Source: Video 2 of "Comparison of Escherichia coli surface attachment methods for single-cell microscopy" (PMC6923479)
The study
The authors hold single E. coli cells on differently coated coverslips, or under an agarose pad, and compare growth rate, size, division, internal pH and quality of attachment.

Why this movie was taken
It is the example for the "PLL in-chamber" coating, in which 0.1% poly-L-lysine is flushed briefly through an assembled flow chamber and washed out before cells are loaded. The strain is EK03 (K-12 MG1655 with a "sticky" flagella mutation and a pHluorin plasmid), probably in MM9 glucose medium at 23 °C, with fresh medium flowing at 4 µl/min. Single panel, phase contrast, 100x objective: cells are dark on a lighter background with a white halo. No fluorescence is shown. One frame every 5 min, 12 h in total. No clock or scale bar is visible.

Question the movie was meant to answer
How do cells on this coating behave over 12 h, in growth, shape, division and attachment?

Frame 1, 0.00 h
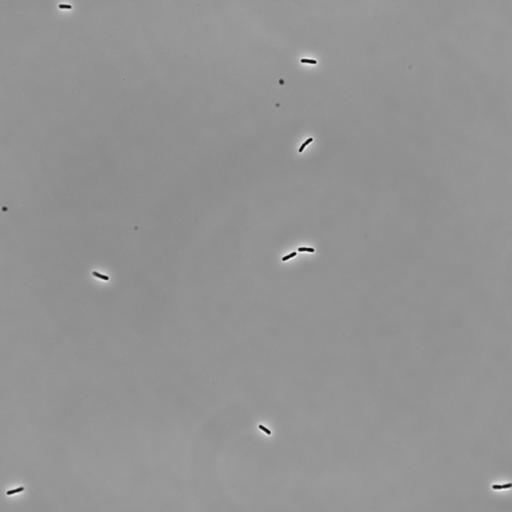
Nine *E. coli* rods, counting one cut by the frame edge, sit widely spaced on a coverslip, probably held by polylysine, whose positive charges bind the negatively charged lipopolysaccharide of the outer membrane. The strain's sticky flagella may add to the grip, which matters because ordinary MG1655 adhered poorly to poly-L-lysine in another comparison (PMC7138128). Each cell elongates by inserting new peptidoglycan along its side wall while its width stays nearly constant. FtsZ then organises a septum at midcell, and two daughters separate. Flowing glucose medium should keep nutrients steady, so the test is whether the coat holds cells through this cycle without disturbing it. Polylysine is a polycation that can damage bacterial envelopes at high dose, so a coat has to be sticky enough for newborns but not harmful.

At the start the cells look intact: they are uniformly dark in phase contrast, so their cytoplasm is dense and not leaking. They are also at different cycle stages. The shortest are probably recent newborns, while the bent rod near the centre line and the one at the edge narrow at midcell as if dividing. One end-to-end pair is probably two sisters, but both are already long and the right one narrows at midcell, so they are probably late in their own cycle. Most lie flat in focus, but one rod fades at one pole, which may be lifted off the glass. Growth and lasting attachment cannot be judged from one frame.

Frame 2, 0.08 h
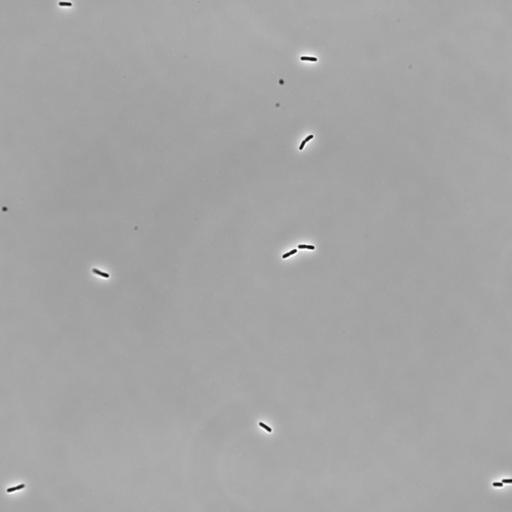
Two dividing cells are finishing cytokinesis, so the final steps of division work on this coating. The rod at the field edge has split: its halves, in line five minutes ago, now lie stepped sideways with their new poles next to each other. Amidases probably cut the last shared septal peptidoglycan, and the freed daughters slid or pivoted apart, which suggests at least one is held loosely enough to shift. The bent rod is close behind, with a deeper midcell cleft and a sharper kink between its halves, although a remaining envelope link cannot be excluded in phase contrast.

The other cells stay dark, with no clear elongation beyond measurement error, as expected for a slow cycle at 23 °C over five minutes. All cells shift together by a similar small amount, which is stage drift rather than detachment. The rod with the faint pole remains in place, with that pole still probably raised.

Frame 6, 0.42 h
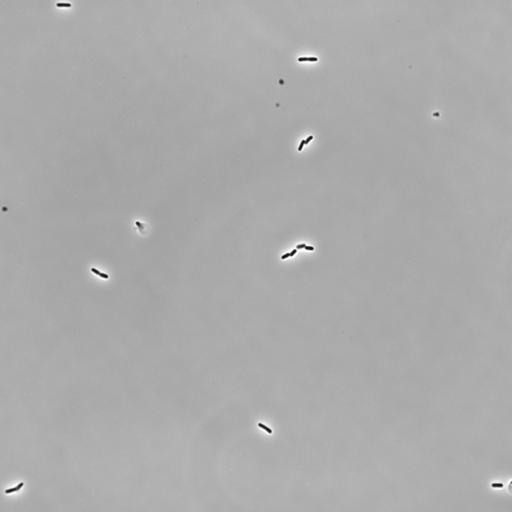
The cells are growing and dividing at a good pace, so the coating is not blocking the cycle so far. Both members of the central end-to-end pair constrict, then kink at midcell within about five minutes of each other, giving four cell bodies; their near-synchrony fits a shared birth time. The bent rod's halves begin to slip alongside each other, and three other rods now narrow or kink at midcell. One of these, the topmost long rod, has lengthened by roughly 20%.

Attachment is less settled. Between 0.17 and 0.25 h two new bodies appear, probably drifting objects that landed: one is a cell held by a pole with its blurred body tilted off the glass, the other is a short dark body that may be an upright cell or a particle. In the same five minutes the outer daughter at the edge gives way to a halo, so it tilted up or left. A daughter in the central group also fades in focus from 0.33 h, so separation can tip a newborn off the glass. A brief flow disturbance could explain the changes at 0.25 h. The rod with the faint pole now lies in focus along its length, so that pole probably settled.

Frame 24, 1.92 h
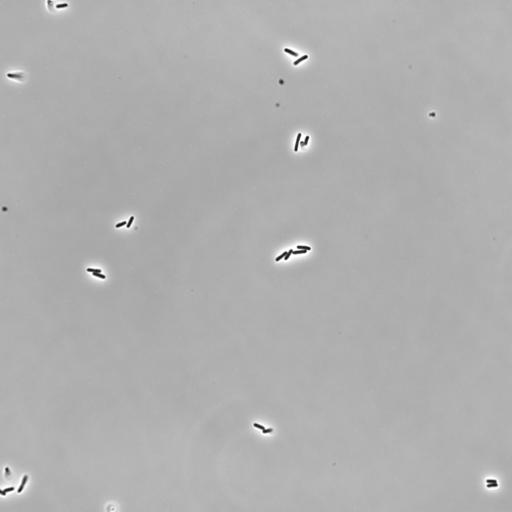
The coating now permits a full round of growth and division, but its hold on newborn cells is patchy. The topmost rod splits by 0.67 h, and its daughters lengthen by about 36% in the next hour, suggesting a doubling time a little over two hours, plausible for 23 °C. The bent rod's daughters grow similarly. One then divides before 1.92 h while its sister stays whole, so their cycles have already lost step.

Daughters pivot and slip alongside each other, as in the central group, so separation and elongation probably push on cells held at only a few points. The pole-held arrival lies flat by 0.83 h and divides by 1.33 h, so it was viable. Attachment also fails: one daughter of the rod near the top edge tilts off the glass by 1.33 h, one daughter of the lower central rod is tilted as soon as they part at 1.00 h, and the outer daughter at the right edge comes back into focus at 1.00 h but is gone by 1.17 h. Its remaining sister grows and divides by 1.50 h. A rod that lands tilted at the left edge lies flat by 1.42 h, then lifts one pole again by 1.75 h, possibly under flow.

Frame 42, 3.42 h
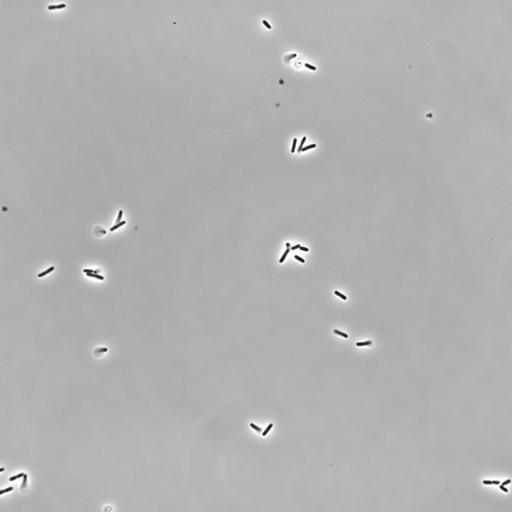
Growth stays steady while the anchoring of newborn cells becomes the weak point. The rod at the top left edge lengthens by about half in 1.5 h and then narrows at midcell, consistent with a doubling time of two to two and a half hours. The right-edge pair swings from side by side to nearly end to end, then reaches four cell bodies by 3.42 h, one pair perhaps still joined. The cells keep their rod shape and density, so I see no sign of polylysine toxicity.

Daughters often lose their footing around division. The top-left rod's tilted sister is gone by 2.67 h. The central group loses a rod by 2.00 h; its survivors fan apart and two divide by 3.17 h, one probably leaving a daughter upright. The long rod above them halves by 2.42 h beside a tilted neighbour, but only three flat rods remain by 2.50 h, so one daughter has gone and the other unsettled cell has settled. Near the top, a daughter of the topmost rod divides by 2.83 h and leaves one product standing upright while its other neighbour is held only by a pole. In another *E. coli* flow chamber the old pole held more firmly than the pole made at division (PMC11263347), which would explain why newborns tip or leave.

Other cells land, including three flat rods right of centre, perhaps daughters released upstream. Position therefore no longer guarantees ancestry.

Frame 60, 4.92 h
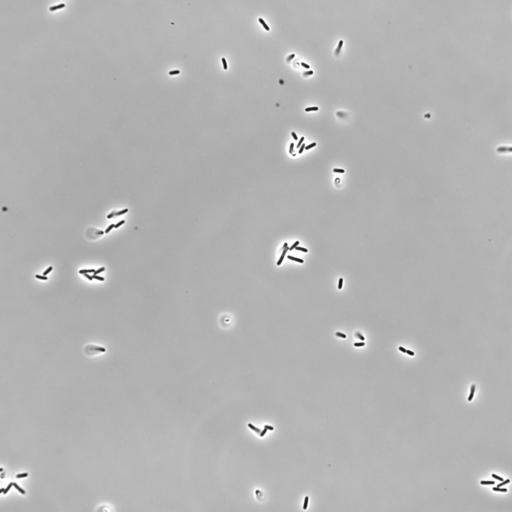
Growth and division continue, but the attached population is turning over: newborns leave while floating cells land, and the area covered by cells rises by nearly half. The short rod near the top lengthens by almost 50% in 1.5 h, and all five cells of the central group elongate in place. A rod that lands to the right of the three flat rods by 3.50 h is deeply constricted by 4.92 h, so newly landed cells continue their cycle.

Most losses follow division. One of the flat rods halves by 3.83 h with its sister missing, another divides and tilts a daughter off the glass by 4.42 h, and the top-left rod keeps one daughter. By contrast, the right-edge group keeps all four cells, so hold varies from cell to cell, probably with patchy polylysine or adhesive contacts.

Streaks at 3.83 and 3.92 h are probably cells carried past in the flow, supporting an upstream supply. Some arrivals fail within 15 minutes, whereas the raised rod at lower left stays held by one pole and apparently lengthens, so partial attachment does not stop growth.

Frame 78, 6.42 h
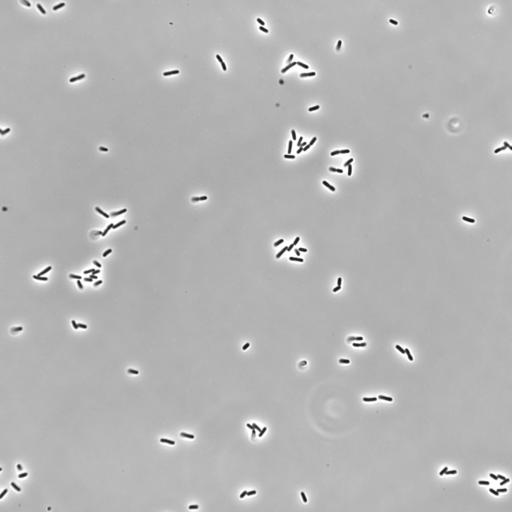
Landing and division together now outpace loss, and the attached population rises by roughly 60-80%, more than growth alone at a two-and-a-half to three-hour doubling would give. Growth continues: the isolated rod left of the top centre lengthens by about 40% and its neighbour kinks at midcell. In the compact left-hand group, four rods become about eight bodies, nearly all still held, so losing a daughter is not inevitable and retention varies with place.

Partial attachment can go either way. An upright cell right of the upper central group tilts by 5.42 h, lies flat by 5.58 h, then elongates, probably as more of its envelope meets the polylysine. The pole-held rod at lower left comes nearly flat by 5.17 h but is gone by 5.33 h. Division still exposes weak anchoring: a pair above the upper central group stays together until 6.17 h, then loses one member.

The landings come partly as a burst. At least seven rods settle clear of any neighbour within a single five-minute step at 5.08 h, and some divide within half an hour. These are full-length rods rather than newborns, so they probably came loose mid-cycle or from the loaded suspension upstream. Raw counts therefore overstate growth.

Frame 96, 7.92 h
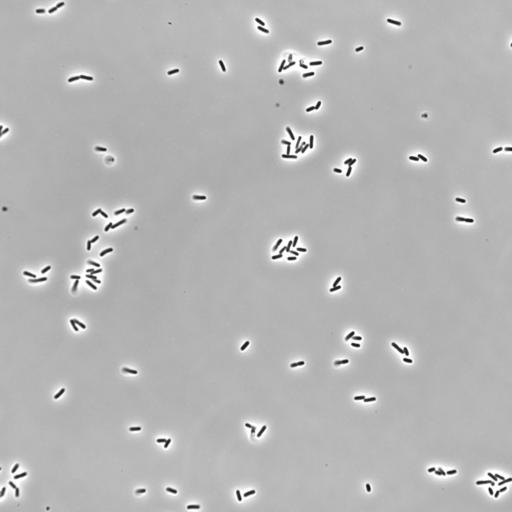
The population grows only modestly over these 1.5 h, by about a quarter, less than a steady doubling time would give without losses, so detachment around division now offsets much of the gain. Growth itself continues: the rod near the top right lengthens by well over half, while many other cells are slower, and cells stay dark and rod-shaped.

Right of the upper central group, one constricting rod disappears by 6.50 h. Its neighbour lifts a pole at 6.67 h, becomes two folded bodies by 6.75 h and loses both by 7.67 h, so poor hold can precede separation as well as follow it. The two isolated rods left of top centre each end with one daughter. Septation probably adds force while contacts are few.

Elsewhere the hold strengthens. In the left-hand group a cell that had stayed on one pole since 3.42 h lies flat by 7.00 h and divides before 7.92 h, so a single-pole hold can last three and a half hours and still mature. The upright cell in the lower centre also lies flat by 7.00 h, then elongates. A rod landing by 6.83 h right of the upper groups constricts within the next half hour and keeps both daughters, and the compact central group gains bodies without obvious loss. Patchy adhesion still fits best.

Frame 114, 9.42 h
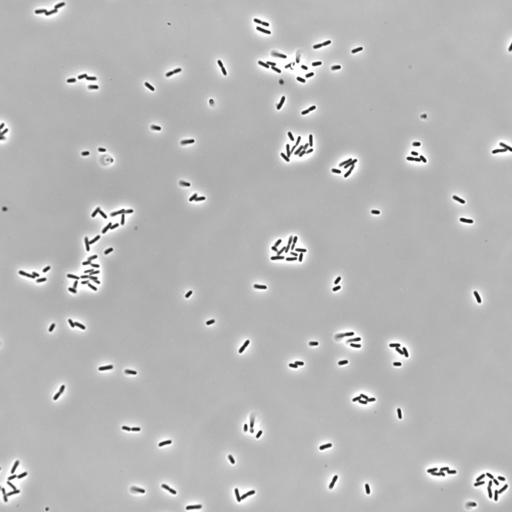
Landing now adds clearly to division, and the attached population rises by roughly a third although cells keep leaving. Growth continues but differs between cells: a rod below the compact central group lengthens by about 45% in 1.25 h, while the typical isolated rod now fits a doubling nearer three hours. Several narrow at midcell. The cells stay dense and rod-shaped, with no filaments that would suggest blocked division.

Fate after division still depends on place. The isolated rod left of centre constricts by 8.42 h, then folds into two daughters that both stay. It was a lone newborn at 6.58 h, so its whole cycle took about two hours. A lower-right pair becomes four held bodies. By contrast, a constricted rod near the right edge keeps one daughter by 8.17 h. The rod near the top right vanishes by 8.33 h without visible separation, so division is not the only moment of weak hold.

A tilted newcomer beside the isolated rod settles flatter between 8.67 and 8.92 h, probably as contacts multiply. Several more cells appear by 9.42 h, one upright. Out-of-focus streaks, probably passing cells, again suggest an upstream supply.

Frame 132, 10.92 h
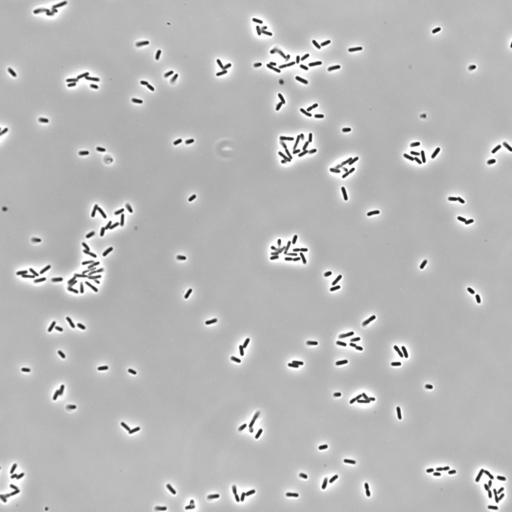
Division and fresh landings together still outpace loss, raising the attached population by roughly a quarter to a third. At least 20 rods land clear of any neighbour and stay for 15 minutes or more, so immigration supplies much of that gain. Growth continues with a wide spread: the isolated rod right of the compact central group lengthens by about half, and both rods near the right side divide or kink at midcell, while the typical isolated cell is slower. Cells stay dense and rod-shaped, so there is still no sign of toxicity or blocked division.

Left of the upper groups, three isolated rods divide and keep both daughters, one pair staying in line from 10.17 h. A V-shaped pair nearby loses one member by 10.67 h. The survivor, already narrowed at midcell, is a single short cell by 10.75 h, so one lineage fails twice around division. Two tilted rods beside these cells also go, by 9.92 and 10.42 h, whereas a tilted cell in the lower centre settles nearly flat by 10.67 h. Tilt thus marks a weak hold with no fixed outcome, probably depending on how quickly new contacts form against the flow.

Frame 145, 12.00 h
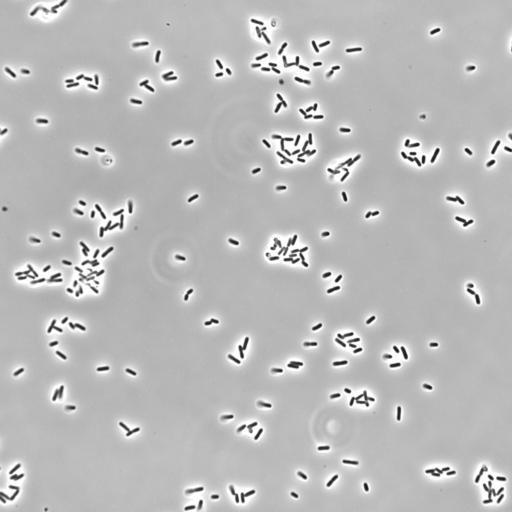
Growth and division continue to the end, but imperfect anchoring still decides which cells remain. The two sisters held in line left of the upper compact group lengthen by only about 15-20% in the last hour without moving apart, a doubling nearer four to five hours, so firm hold does not mean fast growth. Right of centre, one isolated rod becomes two held daughters, and two below left kink at midcell. By contrast, the constricted rod above the lower central group is left as one short daughter by 11.25 h, as is the rod below the upper compact group by 11.67 h, and another right of centre vanishes by 11.08 h without visible division.

Arrival is selective too. Flat newcomers landing beside the compact groups by 11.25 to 11.67 h stay, while two blurred ones are gone within about 10 minutes, probably because few contacts had formed against flow. A tilted cell in the left-hand group pivots yet holds throughout.

Over 12 h, cells on this coating keep normal rod shape and divide without filamentation, so its limit seems to be uneven retention rather than gross toxicity. Landing cells mean the crowding overstates growth.

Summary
E. coli* rods elongate, divide at midcell and stay on the glass only if their envelope makes enough contacts, probably through polylysine charge and perhaps the sticky flagella. Nine rods are present at the start. Several constrict or divide within 0.42 h, so the coating does not stop the cycle. Well-followed cells double in about two hours in the first generation; later isolated cells range from about two to more than four hours, typically near three. From 0.25 h onward, daughters vanish, tilt off the surface or swing around division, while floating cells land: a burst of at least seven near 5.08 h, then continuously to the end. At least 90 rods land clear of any neighbour and stay for 15 minutes or more. Some newcomers soon divide, and some tilted cells settle flat, such as the upright cell at 5.42-5.58 h and one that stayed on a single pole from 3.42 to 6.92 h, while others are lost. Retention is patchy: the right-edge group still holds four cells at 4.92 h while other pairs lose a daughter. By 12 h roughly 200 cell bodies cover the field, in loose groups and as singles, the product of growth, immigration and loss. They remain dense and rod-shaped, with no filaments.

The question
The movie answers partly. For shape and division the answer is clear: cells remain normal rods that divide at midcell without filaments, as 0.00, 4.92 and 12.00 h show. Attachment is serviceable but uneven: the pair at right persists and multiplies (1.92-12.00 h), but daughters are lost around division, tilted cells come and go, and cells pivot, as at 1.92 and 4.92 h. In the same paper's agarose-pad movie, progeny stay packed as compact colonies, so the losses here reflect the surface hold, not division itself. Growth continues throughout but may slow, and arrivals make raw counts unreliable. Phase contrast says nothing about internal pH, and one field per coating cannot rank them. The coating itself is uncertain: the files run in numbered order from the 10 h APTES movie to the gel pad, and this one appears to fall third, which the supplement lists as rinsed rather than in-chamber polylysine.

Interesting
First, attached mothers may act as a "baby machine", shedding newborns that land downstream. Late arrivals are short (typical length about a third less than the full-length rods that landed in the burst near 5.08 h), but that burst must have another source, such as loaded cells shaken loose. Confidence is moderate. Mixing two fluorescent strains, with one confined upstream, would trace their origin.

Second, adhesion seems to mature: several tilted cells became flat and then elongated, one after three and a half hours on one pole. This could reflect accumulating polylysine or flagellar contacts; in another flow chamber the old pole of *E. coli* held more firmly than the new one (PMC11263347). The settling is visible, but its cause is a guess. Comparing the strain without flagella and varying the flow, with contact imaged by TIRF or interference microscopy, would separate these.

Third, retained groups grow less than expected. The central pair gives roughly 16 bodies by 12 h, whereas doubling every two to three hours predicts about 32-128. Losses are seen there, but growth probably slows too: typical doubling goes from about two hours to just over three, and cells become shorter, which in *E. coli* usually accompanies slower growth. The file just before this one in the series shows a similar trend, so it may belong to the medium or chamber rather than this coating. Confidence is low to moderate, because few cells can be followed early and newly landed cells dilute the later sample. Frame-by-frame lineage tracking, with effluent counts, would tell which.

